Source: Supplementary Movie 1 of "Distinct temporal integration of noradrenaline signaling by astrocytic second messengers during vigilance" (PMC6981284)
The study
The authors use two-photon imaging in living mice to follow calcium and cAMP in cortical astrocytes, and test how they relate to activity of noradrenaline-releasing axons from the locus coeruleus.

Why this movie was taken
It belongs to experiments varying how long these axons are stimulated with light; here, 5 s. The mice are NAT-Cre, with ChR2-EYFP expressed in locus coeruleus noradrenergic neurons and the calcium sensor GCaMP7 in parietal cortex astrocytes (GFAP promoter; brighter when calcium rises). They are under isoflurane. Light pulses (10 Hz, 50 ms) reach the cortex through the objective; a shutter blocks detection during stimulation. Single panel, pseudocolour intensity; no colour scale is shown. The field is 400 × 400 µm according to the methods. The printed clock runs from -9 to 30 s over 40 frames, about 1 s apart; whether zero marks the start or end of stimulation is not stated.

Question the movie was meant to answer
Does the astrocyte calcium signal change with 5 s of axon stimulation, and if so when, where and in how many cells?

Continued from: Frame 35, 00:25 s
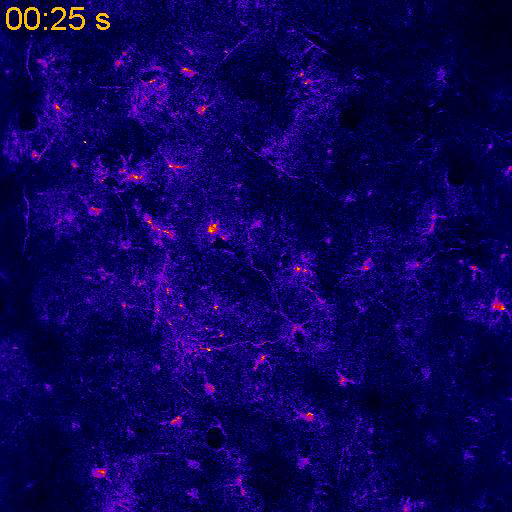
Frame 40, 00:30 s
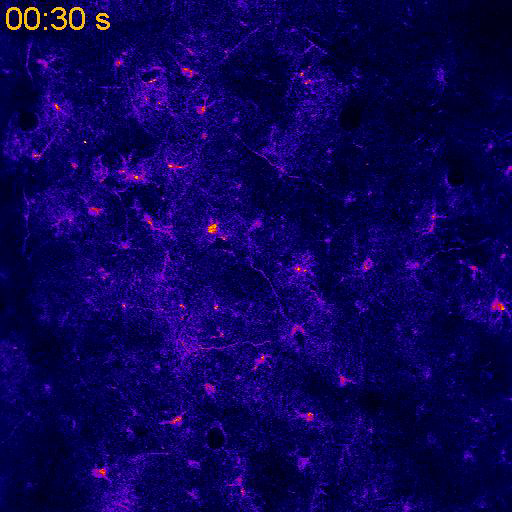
The astrocytes have settled into a resting state, with no second calcium release by the end of the movie. Most somata, including the one beside the central gap and the right-edge cell, hold their level for all five seconds, at about the brightness they had before stimulation. Only the haze of the upper-centre and left-centre territories and the left-centre astrocyte's upper fork still thin slightly, and the fork, among the last parts to recover, reaches its resting level.

Of the points beside that cell's lower branch, one disappears by 28 s and another fades and returns by 30 s, while the spot near the left edge stays bright to the end. None spreads. They could be local calcium microdomains or small structures shifting through focus, as the flickering parts of the fork also suggest.

Overall, 5 s of stimulation was followed by one widespread rise that reached practically all recognisable astrocytes, cresting at about 2 s, half gone by 6 to 7 s and cleared from most of the field by 16 to 20 s, later in a few territories. Some territories joined 1 to 2 s after the rest. Shared noradrenaline remains the likely cause, but this movie has no light-only or receptor-blocked control, and the onset in most cells was not seen.

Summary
Cortical astrocytes listen to locus coeruleus axons. In other work, noradrenaline drives widespread astrocyte calcium surges through α1 receptors and type 2 IP3 receptors (PMC4804173). Here the astrocytes stayed quiet from -9 to -1 s. By 0 s calcium had risen over about 84% of the field; the rest lay in discrete patches, up to the size of one astrocyte's territory, that joined over the next 1 to 2 s. The field crested at about 2 s in somata, branches, fine processes and probable endfeet. No travelling front was visible, which favours a shared diffuse signal read by each cell with its own delay.

Recovery was smooth for the field but uneven between cells. Half of the signal was gone by 6 to 7 s, four fifths by 10 s, and nearly all by 16 s, with a few left-centre and upper-centre territories fading until 25 s or later. Pumps probably overtook release. Why release fell is not shown: in the study's noradrenaline movie, after a longer 30 s stimulation, the signal stays raised for nearly 30 s, so transmitter clearance need not be the only reason.

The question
Largely answered. Astrocyte calcium rises after 5 s of stimulation: compare -1 and 0 s for the change, 2 s for the crest, and 8, 13 and 20 s for the decline. Practically every recognisable astrocyte joins: of about 100 bright points found at rest, mostly somata and branch stubs, all rise at least 1.5-fold and nearly all at least double in display brightness. The right side looks weaker but was dimmer at rest and rises by the same factor, about fourfold, though it recovers sooner.

Latency and the order of the early cells remain unknown. Zero most likely marks the end of stimulation, because the study's 30 s movies use the same clock and also show no blanked frames. Saturation hides peak sizes in somata. One trial without light-only or receptor-blocked controls cannot prove that noradrenaline caused the rise, or show how duration matters.

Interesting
1. Some territories join late. At 0 s several stand at or up to about 30% below their resting level, with the soma beside the central gap and the right-edge soma dimmer still, then reach full brightness by 2 to 4 s. The delay is fairly certain, since soma, branches and haze lag together. The dip could be a brief calcium fall, an after-effect of the light on the fluorophores, or partly focus. Light-only trials and a calcium-insensitive marker would separate these; repeat trials would show whether the same cells are always late.

2. Territories that stay raised longest were brighter at rest but did not rise by a larger factor. More sensor may buffer calcium and slow its removal, or these cells may differ in receptors, stores or axon supply. The relation is clear, its cause unknown. A lower sensor dose or a second, dim indicator would test buffering.

3. Probable axons vanish at 0 s, even over dark territories, and gradually become visible again over roughly 8 to 16 s, in their old places. Bright haze masks them for much of this time; a reversible focus shift or light-induced darkening of EYFP could explain the initial loss. The one clearly outlined vessel, near the lower edge, shows no lasting constriction. Volume imaging would help.

